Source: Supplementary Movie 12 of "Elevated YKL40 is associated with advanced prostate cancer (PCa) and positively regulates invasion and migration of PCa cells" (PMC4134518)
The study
The authors raise or lower YKL40 in two human prostate cancer cell lines, LNCaP and C4-2B, and test migration, invasion and growth in soft agar.

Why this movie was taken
It belongs to the LNCaP knockdown invasion pair (Movies 11 and 12). Cells were grown on a thin Matrigel coat in a 96-well plate, scratched with a pin wound maker and covered with a second Matrigel layer (1 mg/ml). From file order this is probably the YKL40 siRNA (siYKL) well and Movie 11 the scrambled-siRNA control; the file does not say which. Single panel, no fluorescent marker described; Incucyte images at 10×, every 2 h, clock from day 0 0:00 to day 2 0:00 (48 h). The paper does not explain the light and dark shading in the movie. A scale bar is printed but its value is not legible.

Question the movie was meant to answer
Do the cells enter the Matrigel-filled wound over two days, how far, and does this differ between siYKL and scrambled control?

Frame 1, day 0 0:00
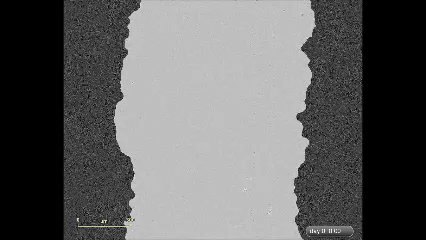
Two sheets of LNCaP cells face each other across a fresh scratch now filled with Matrigel, a basement-membrane-like gel rich in laminin and collagen IV. LNCaP is a lymph-node-derived, androgen-sensitive prostate cancer line, and in other work it is only weakly invasive. To enter the gap, edge cells must extend actin-driven protrusions, grip the matrix through integrins, and squeeze through the gel or digest it with proteases. Division behind the front could also push the edge forward, so an advancing margin would not by itself prove invasion.

The experiment asks whether this depends on YKL40, a secreted chitinase-like glycoprotein without chitinase activity. In gastric cancer cells it binds the surface receptor CD44 and activates ERK and AKT (PMC6117920). If this is the siYKL well, as file order suggests, the cells should be making less of it, but nothing in the image reports its level.

At time zero the gap is open along its whole length and takes up about 60% of the field, roughly 1 mm if this is the usual 10× Incucyte field of nearly 2 mm (PMC4506581). A few small bright bodies already lie well inside it, debris or cells stranded by the scratch. The margins are scalloped, with short points of cells, which probably reflect uneven tearing by the pin rather than migration. The flat dark shading probably marks the cell sheets and hides individual cells, so protrusions cannot be judged.

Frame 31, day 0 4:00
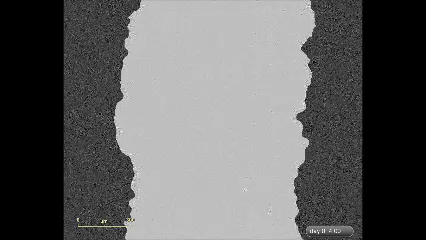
Edge cells on both sides are probably starting to reach into the Matrigel, but only just. Fine bright and dark texture appears immediately inside the gap, first in a few patches by 2 h, including a notch in one margin, then along more of both edges by 4 h. It stays a thin, broken fringe, and the middle of the gap gains no cells.

This fits edge cells re-spreading after the scratch and pushing out their first actin-driven protrusions, before cell bodies follow. LNCaP cells divide slowly in other work, so proliferation is an unlikely cause of a fringe on both sides within 4 h. Settling of the gel or a small focus change could contribute.

One correction: the dark outline is identical down to each point, so it is probably a fixed mask of the original wound rather than the live sheet. Its stillness does not show that the cells are immobile.

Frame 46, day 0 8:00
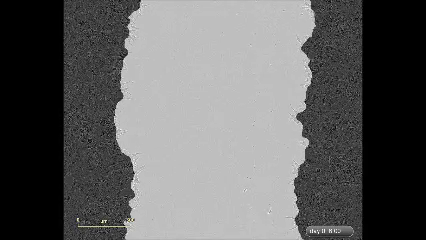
The edge cells are now probably extending thin, straight processes into the Matrigel. The broken fringe of 4 h has sharpened by 6 h (the clock's even 2-h steps make this 6 h) into fine spikes that point away from both sheets. They are longest around the projecting points of cells, where they fan outward, while other stretches of margin carry few. The spikes follow the local direction of the edge, which makes gel settling or a focus change a weaker explanation for the fringe.

Narrow extensions like these would let cells probe and grip the laminin-rich gel through integrins before the bulkier cell body and nucleus must get through. However, the longest are roughly 60 µm, about three LNCaP diameters (near 20 µm in other work, PMC7782084), so some could be whole stretched cells rather than processes. Some lines could also be wrinkles in the gel as edge cells pull on it; this resolution cannot separate these.

The centre stays empty, so this is early entry at the rim rather than established invasion. Without the control, it says nothing yet about YKL40.

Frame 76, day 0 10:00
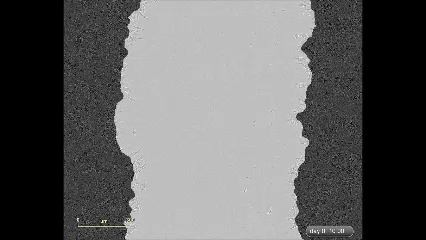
The first edge cell has probably left its sheet and moved into the Matrigel. In the concave stretch of one margin, a tuft of short processes lengthened into a single thin spike. By 10 h the spike is gone, and a small compact body lies clear of the edge, near where its tip had reached. That order suggests a cell anchored a leading process in the gel, pulled its body forward and released its rear. A shed fragment or a dying, rounded cell could look similar, so whether it keeps moving will matter.

Elsewhere the processes lengthen and spread along the same margin, above and below this site. On the opposite margin some spikes have withdrawn, and small compact spots now sit just inside the gap. Extension and withdrawal fit probing cells better than fixed creases, though gel wrinkles could also relax when a cell lets go.

The advance is still local and shallow, and the centre remains empty.

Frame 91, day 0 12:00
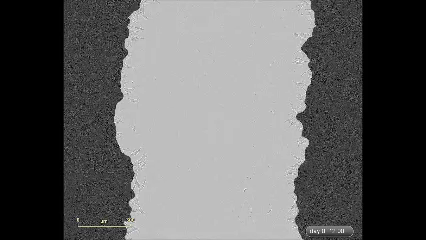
Edge cells on the previously lagging margin have resumed reaching into the Matrigel, so both fronts are now active. Where spikes had withdrawn by 10 h, textured tufts extend again by 12 h, most clearly around a projecting point of the sheet and along the stretch below it. Repeated extension and withdrawal suggests that actin-driven processes are testing the gel, and only those that grip through integrins persist. The tufts are also getting denser, which could mean cell bodies are starting to follow, though gel wrinkled by traction could look similar.

The small body in the opposite margin's concavity looks thinner and has shifted by nearly its own width, roughly 15–20 µm, along the margin rather than deeper. That is compatible with a live cell re-gripping the gel, but one small step does not settle whether it is a cell or a fragment. The compact spots far ahead of the fronts hold position, so they are probably debris or cells stranded by the scratch, and their stillness shows that the shift is not image drift.

Most of the gap remains uninvaded.

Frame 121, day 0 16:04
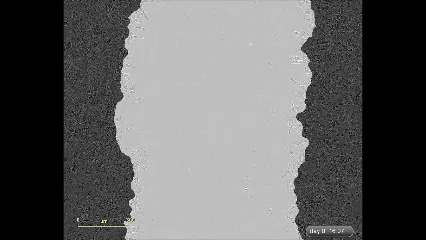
Edge cells on both margins keep probing the Matrigel, and the fronts gain little net depth, less than half a cell diameter on average in four hours. On the more recently active margin, a long oblique process stands out below a projecting point of the sheet at 14 h, and by 16 h it is shorter, thicker and bent in nearly the same place. It could be a process that lost tension, or a whole stretched cell that contracted. Nearby tufts change shape yet keep roughly the same reach, while a dense textured patch higher up pushes slightly further in. Limited matrix digestion, weak traction or slow passage of nuclei through the gel could each explain the slow gain, and none is visible here.

In the opposite margin's concavity, a thin textured line now runs from the sheet to about where the small isolated body lay. That weakens my 10 h reading of a released cell: it may have been the tip of a cell still attached, or a new process may be following the same path.

The middle of the gap remains uninvaded.

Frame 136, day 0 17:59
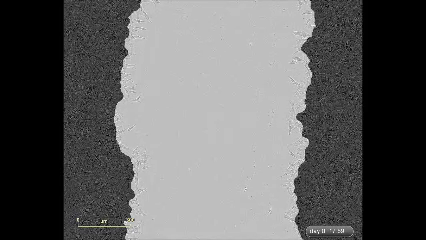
Edge cells are still exchanging one process for another at the Matrigel front, with little net gain in depth. On the more recently active margin, the dense patch that had pushed inward at 16 h thins into a few fine lines. This makes it less likely that cell bodies were massing there. Just below it, an oblique process becomes straighter and clearer, while farther down a slender spike shrinks to scattered spots. Gain and loss so close together suggest local control of actin assembly and integrin grip, though relaxing gel wrinkles could contribute.

In the opposite margin's concavity, the thin line sharpens into a nearly continuous, possibly forked process running back to the sheet. That further favours an attached cell over my 10 h reading of a released one. A straight process is probably under tension from a good grip, but no cell body has clearly followed it.

The spots far ahead hold position, and the centre remains uninvaded.

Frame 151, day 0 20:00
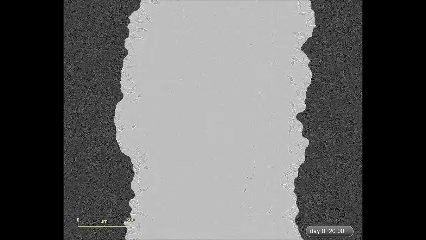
Edge cells are still trading processes at the Matrigel front, and the clearest change is a lost connection. In the concavity, the line that ran back to the sheet at 18 h has broken. By 20 h a short compact body remains near its former tip, with a small tuft at the sheet edge and clear gel between. This could be a cell that let go at its rear and gathered itself around its front grip, or a process that snapped or thinned below detection. The same sequence appeared around 10 h, and this body lies barely beyond the old tip, so detachment is again plausible but advance is not shown; my preference at 18 h for an attached cell was too firm.

On the opposite margin, the straight oblique process has shortened and broken up, so its grip was probably temporary. Lower down, textured patches reach slightly deeper, perhaps cells beginning to follow their processes. The centre remains uninvaded.

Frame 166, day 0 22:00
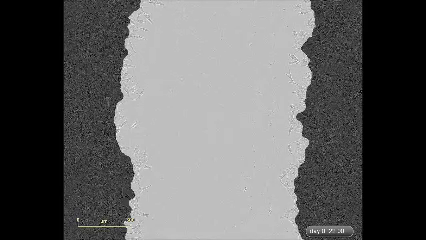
Edge cells on both margins are holding the ground they had reached in the Matrigel and reshaping their processes, with almost no new depth. Low on the more recently active margin, the textured patch that I thought might be cells following their processes now has two straight borders that converge on one tip, at about the same reach as before, and the space between them stays mottled. That mottling favours a wedge of cells behind a shared leading point, though neighbouring processes pulling on the same patch of gel could crease it similarly. Higher on that margin, an oblique process becomes longer and clearer.

Processes sharpen on both sides at once, so a small focus change may explain part of this.

In the opposite concavity, the small body now appears as short paired lines, about 50 µm long and 20 µm wide, still separated from the sheet. That is the size of one stretched LNCaP cell with its two edges in view, which supports a released cell gripping the gel, but it has not clearly gone deeper. The centre remains uninvaded nearly a day after wounding.

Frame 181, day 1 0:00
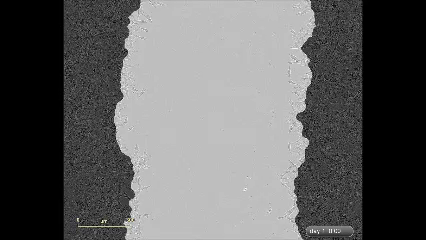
Edge cells keep the shallow zone they had reached in the Matrigel, with a gain of at most about 10 µm, and one of their contacts is lasting longer than most. On the more recently active margin, the two lines converging on a shared tip survive to 24 h at the same reach, though fainter. An oblique process appears just above them, and a second, smaller wedge becomes clearer farther down. Persistence suggests a steadier integrin grip, but without forward movement the pull may be going into straining the gel rather than moving cell bodies through it. Gel creases held under tension would look much the same.

Higher on that margin, the long oblique process seen at 22 h is replaced by shorter fragments, so turnover continues nearby.

In the opposite concavity, the stretched body of 22 h is fainter and shorter, and its centre lies about 25 µm back toward the sheet and along the margin, while the bodies far ahead keep their places. A live cell that let go at its front and retreated would do this; a fragment pulled back by strained gel is possible.

Halfway through the recording, the centre remains uninvaded.

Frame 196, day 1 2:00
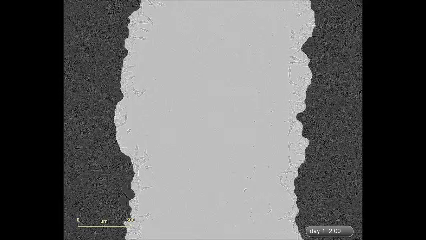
Edge cells keep reshaping their processes within the same shallow zone of Matrigel, with no clear net advance between 24 and 26 h. On the more recently active margin, the two lines that shared a tip survive as a more rounded, less taut outline at similar reach, and the oblique process above them has faded. The smaller wedge farther down has also broken up. This probably means tension on those contacts eased, through weaker actomyosin pull or loss of integrin grip; relaxing gel creases would look similar.

On the opposite margin, short processes stand out more clearly near the top. In its concavity, the compact body is distinct again and has moved another 20 µm or so in the same direction, back toward the sheet and along the margin. Two successive steps on one course favour a living cell crawling in the gel over a fixed fragment.

One correction: part of the fringe ends along an abrupt, straight line, probably a video-compression boundary, so my earlier claims of constant reach and brief process turnover were too firm. The centre shows no invading cells, though faint processes could be lost there.

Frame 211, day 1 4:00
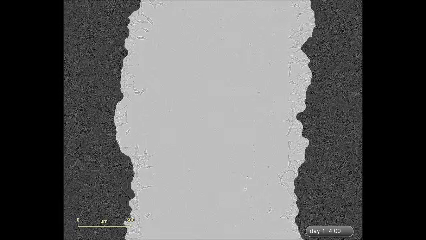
Edge cells on the concavity side are probably strengthening or extending a few processes in the Matrigel, while the front as a whole gains little. Just below the concavity, two slender processes, faint and broken at 26 h, become more continuous by 28 h and reach straight into the gel. One was already present at nearly the same reach, so this looks more like reinforcement of existing contacts, perhaps actin bundling under tension, than fresh invasion. Near the top of this margin, the outer ends of some processes show as short, thick, bright-edged segments, the length and width of one elongated LNCaP cell, so a few cell bodies may already lie in the gel. Slightly better focus may contribute.

The compact body in the concavity keeps its tilt and shifts by less than 10 µm. After its steps up to 26 h this looks like a pause, though so small a shift is near what can be measured.

On the opposite margin, the rounded outline persists at the same reach. It could be the border of a small cell group advancing together, or a crease around it. The centre still shows no invading cells.

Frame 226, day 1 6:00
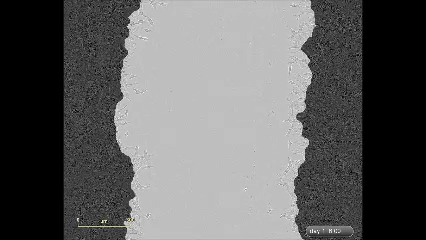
Edge cells are still remodelling their contacts with the Matrigel without moving the front clearly deeper. On the more recently active margin, the rounded outline that persisted to 28 h has opened up by 30 h, leaving an oblique line on its upper side and scattered spots near its former tip. This weakens my suggestion that it bordered a cell group advancing together. Processes that lost integrin grip, or a gel crease that slackened, would fit better, although thin parts may simply have dropped below detection.

Below the opposite concavity, the reinforcement I proposed at 28 h has not held evenly: the upper process now bends back toward the sheet at about the same reach, while the lower one is fainter. Inside the concavity, short processes stand out more clearly near the sheet. The compact body there is smaller and has moved on by about 20 µm, again along the margin and slightly toward the sheet. It is probably a live, rounded-up cell moving through the gel, but away from the wound centre, so it adds no invasion depth.

The centre still shows no invading cells.

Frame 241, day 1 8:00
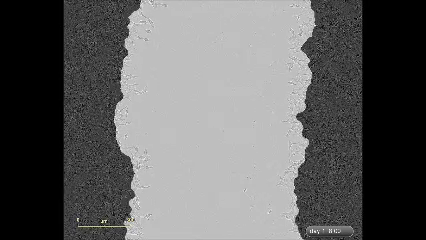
Edge cells below the concavity have probably pulled their contacts with the Matrigel taut again, without carrying the front deeper. The upper process, bent back toward the sheet at 30 h, runs straight into the gel by 32 h, and the fainter lower one is again a clear line, both at nearly their earlier reach. This weakens my reading that the 28 h reinforcement had failed: the same contacts probably slacken and tighten as actomyosin pull varies. Gel creases under changing tension would do the same.

The small body in the concavity continues along the margin. Since 22 h it has covered some 80 µm, about 8 µm per hour and several times its own length, ending closer to its sheet. That is a plausible speed for a crawling tumour cell, so single LNCaP cells can probably move in this gel.

On the opposite margin, the oblique line left from the opened outline gives way to a faint arch and short lines near the old tip. The grip there may have persisted through the apparent loss, but no cell body follows.

An isolated body well ahead of that margin changes from rounded to slanted without moving, so it could be a live stranded cell or debris seen at a different focus. The centre still shows no cells arriving from either sheet.

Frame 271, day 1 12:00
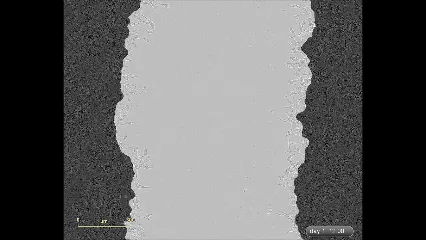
Edge cells on both margins are still reworking their grip on the Matrigel, and parts of the invaded zone are both filling in and deepening. On the upper half of the more recently active margin, texture spreads into the clear bays between processes between 32 and 36 h, so the average edge there moves in by about 20–30 µm, although the longest tips gain little. Cells moving up behind their leading processes would do this, as could wrinkled gel. Beside the next point down, a thin process that ran straight inward at 32 h is bent and slightly shorter by 36 h, so nearby contacts are not advancing together.

In the opposite concavity, a straight process from the sheet lengthens a little, so this hollow stretch is still gaining ground. The compact body beside it has nearly stopped close to the sheet. Below the concavity, the lower straight process persists while the upper one fades into short texture. That weakens my idea that both were durable contacts that slackened and tightened; perhaps only the lower kept its grip. Near the top, processes now form a curved outline at about their earlier reach.

The isolated bodies well ahead have not migrated, and the centre still shows no invading cells.

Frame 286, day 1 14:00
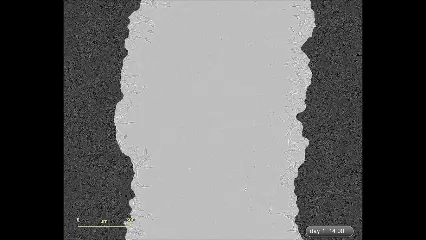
Edge cells are mostly re-angling and re-tensioning existing contacts with the Matrigel, with little new ground gained. Low on the more recently active margin, a dense slanted tuft points toward an isolated body that has stayed put. It already reached this far at 36 h, so its contact with the gel is being held rather than extended, and no cell body is seen leaving it.

In the opposite concavity, the straight process lengthens by about another 10 µm, reaching some 130 µm from the original edge. Actin-driven outgrowth fits, although it could equally be a stretched cell.

Below the concavity, the lower process keeps its tip while its base swings oblique to the sheet. This suggests that the front grip holds while the cell behind it shifts, although a crease pulled from a new angle would look similar. The upper process is again a short line at its old reach, so my 36 h suggestion that only the lower one kept its grip was too firm.

The compact body in the concavity looks denser and has hardly moved; rounding, death or focus could explain that. The centre still shows no invading cells.

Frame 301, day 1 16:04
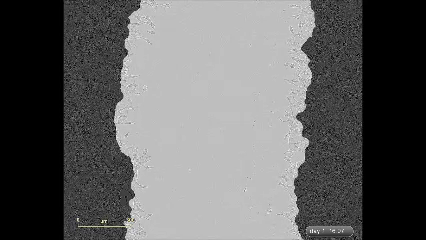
Edge cells are still remodelling their hold on the Matrigel at about the same depth, and some contacts have probably slackened. On the more recently active margin, the curved lines below the lower projecting point break into short, scattered texture by 40 h. Beside that point, a short process stands out more clearly but reaches little farther. Uneven actomyosin pull or integrin grip would explain these neighbouring differences; relaxing gel creases would look similar.

Lower on this margin, the slanted tuft keeps its length and tip, so its grip is being held without visible cell-body entry.

Below the opposite concavity, the lower process is shorter and bent, which weakens my suggestion that its front grip was holding. Higher on that margin, processes are better defined at similar reach, perhaps partly through focus. The concavity's compact body has begun to move again, about 10–15 µm back the way it came, away from the sheet. A change of direction is easier to explain by a live cell than by debris carried in relaxing gel. The centre still shows no invading cells.

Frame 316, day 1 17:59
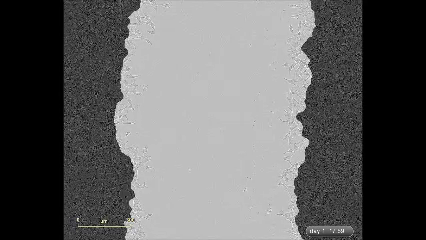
Edge cells on the more recently active margin are probably packing more contacts into the Matrigel they already occupy rather than invading deeper. Between the two projecting points, texture becomes denser by 42 h, especially close to the sheet below the upper point, while its outer limit barely changes. Cell bodies crowding up behind their processes would do this, as would gel wrinkled more tightly by traction. None is resolved, and slightly better focus could add to the effect.

The short process beside the lower point keeps nearly the same tip, so its grip may be holding without carrying the cell forward.

Below the opposite concavity, processes become shorter and more broken, so the filling-in is not shared along both fronts. The concavity's compact body stays distinct and edges a little farther along its reversed path, by less than 10 µm. The centre still shows no invading cells.

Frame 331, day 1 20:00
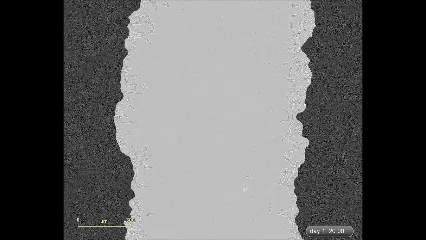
Edge cells on the more recently active margin are still tightening and re-aiming their contacts within the Matrigel they already occupy. Beside the lower projecting point, the short process swings from slanted to nearly straight inward by 44 h while its tip stays put, which fits a held integrin grip with the cell behind it shifting. Just below, broken texture becomes a longer oblique line, either a new actin-driven process or existing fragments pulled taut. The dense tuft farther down gains small rounded spots at unchanged reach. These could be crowded cell bodies, but gel wrinkles or better focus would look similar.

In the opposite concavity, a thin line above the compact body runs more continuously toward the sheet, again without deeper reach; the body itself is fainter.

An isolated body well ahead of the front turns from slanted to round and bright in place. Rounding before division, death or a focus change are all possible, but it has not migrated. The centre still shows no invading cells.

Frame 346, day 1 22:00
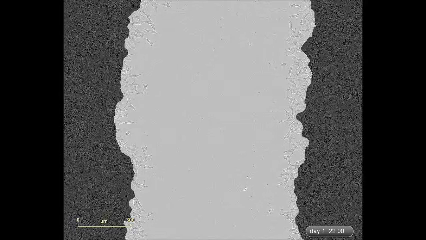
Edge cells in the concavity are probably thickening one of the processes they already hold in the Matrigel, rather than pushing it deeper. The thin line above the compact body becomes broader and brighter by 46 h, especially midway along, while its tip stays at about the same reach. Cytoplasm or part of a cell body moving into the process would do this, as would contraction along it; a tightened gel crease or focus change could look similar.

Just above the concavity, the neighbouring process bends without losing its tip, and a lower line breaks up, leaving a compact spot near its end. Higher on this margin, curved outlines straighten into oblique lines, which fits renewed tension.

The concavity's compact body is clearer but unmoved. The isolated body that looked round at 44 h is slanted again, with no sign of two daughters, so rounding for division is now less likely. The centre still shows no invading cells.

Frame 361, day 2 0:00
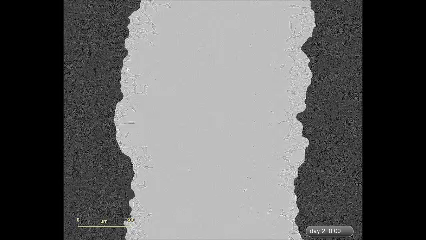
Edge cells end the two days holding a shallow rim of Matrigel, with no cells seen arriving in the centre. Each front reaches on average about 7–9% of the way across, roughly 80 µm or four LNCaP cell diameters, and about 13% along its deepest stretches. In the concavity, the process that looked broad and bright at 46 h is a thin, dark, straight line by 48 h, at about the same reach. This weakens my suggestion that cytoplasm or a cell body was filling it, since a small focus change could reverse its contrast. Beside the lower projecting point opposite, the short process is clearer at nearly its old tip, so its grip probably persists. The isolated bodies well ahead still have not migrated.

A rim several cell diameters deep is hard to build from processes alone, so some LNCaP cell bodies have probably entered, and few have gone farther. Weak traction, little matrix digestion or slow nuclear passage could each limit them. That fits reduced YKL40, but also LNCaP's known weak invasiveness; this well alone cannot separate them. Right-angled outlines in the fringe are probably compression, so fine process shapes deserve little weight.

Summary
LNCaP edge cells must reach into the Matrigel with actin-driven protrusions, grip it through integrins, then squeeze or digest a path for body and nucleus. In this movie they enter a shallow rim and then slow down. The gap starts open, holding only a few stray bodies (0 h). A thin, broken fringe appears by 4 h and becomes spikes pointing away from both sheets by 6 h. By 16 h the fronts have made about 60% of their final advance, and by 24 h nearly 80%. Later gains are local: the upper half of one margin deepens by some 20–30 µm between 32 and 36 h, and the average barely changes after about 40 h. At 48 h each front averages 7–9% of the gap, roughly 80 µm or four LNCaP diameters, so the rim probably contains cell bodies as well as processes; the resolution cannot separate a process from a stretched cell. One small body in a concavity of the margin, probably a released cell, crawls about 90–100 µm between 22 and 36 h, back toward its sheet, then reverses. The bodies far ahead never move. The unchanging dark outline is probably a mask of the original wound. Compression makes individual process shapes, and my accounts of their turnover, uncertain.

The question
Cells on both margins enter the Matrigel, but only shallowly: about 70–80 µm on average per side, and 120–160 µm at the deepest stretches, if the field is the usual 10× Incucyte width of nearly 2 mm (PMC4506581). The centre shows no invading cells at any time.

The two wells differ. In Movie 11, measured the same way, the fronts advance equally to 16 h (about 40 µm in each well). From 16 to 48 h they add about 60 µm more there and about 30 µm here. At 48 h the cells occupy about 23% of the gap there and about 14% here. The later gap exceeds the variation along the margins within each well. If file order is right and this is siYKL, the knockdown well invades less, through failure to keep advancing rather than to start. That remains tentative: there is one well of each, the scratches differ in width, their identity is inferred, YKL40 level is not shown, and slower division could contribute. Replicate wells are needed.

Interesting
First, the two wells part only after about 16 h. If this is siYKL, YKL40 might matter less for first entry than for sustained advance, perhaps because it must build up outside the cells. Moderately sure of the timing, unsure of the cause. Add YKL40 at 0 or 16 h, with nuclei labelled and division blocked.

Second, early spikes fan out around projecting points, while by 16 h the large concavity has gained only about 20 µm against 35–70 µm along the rest of the same margin; it fills later. Edge curvature may favour leader-like cells, or the pin may have damaged the concave edge more. Moderately sure of the pattern, little sure of the cause. Make wounds of set curvature and stain for viability and active integrin.

Third, the body in the concavity moves at about 7 µm per hour but returns toward its sheet, whereas the bodies ahead, in place since 0 h, stay still. A lone LNCaP cell may be able to crawl in this gel yet lack direction, and the still bodies are probably debris. Moderate confidence that it moves, less that it is one intact cell. Label nuclei and track released cells near and far from the sheet, with and without added YKL40.

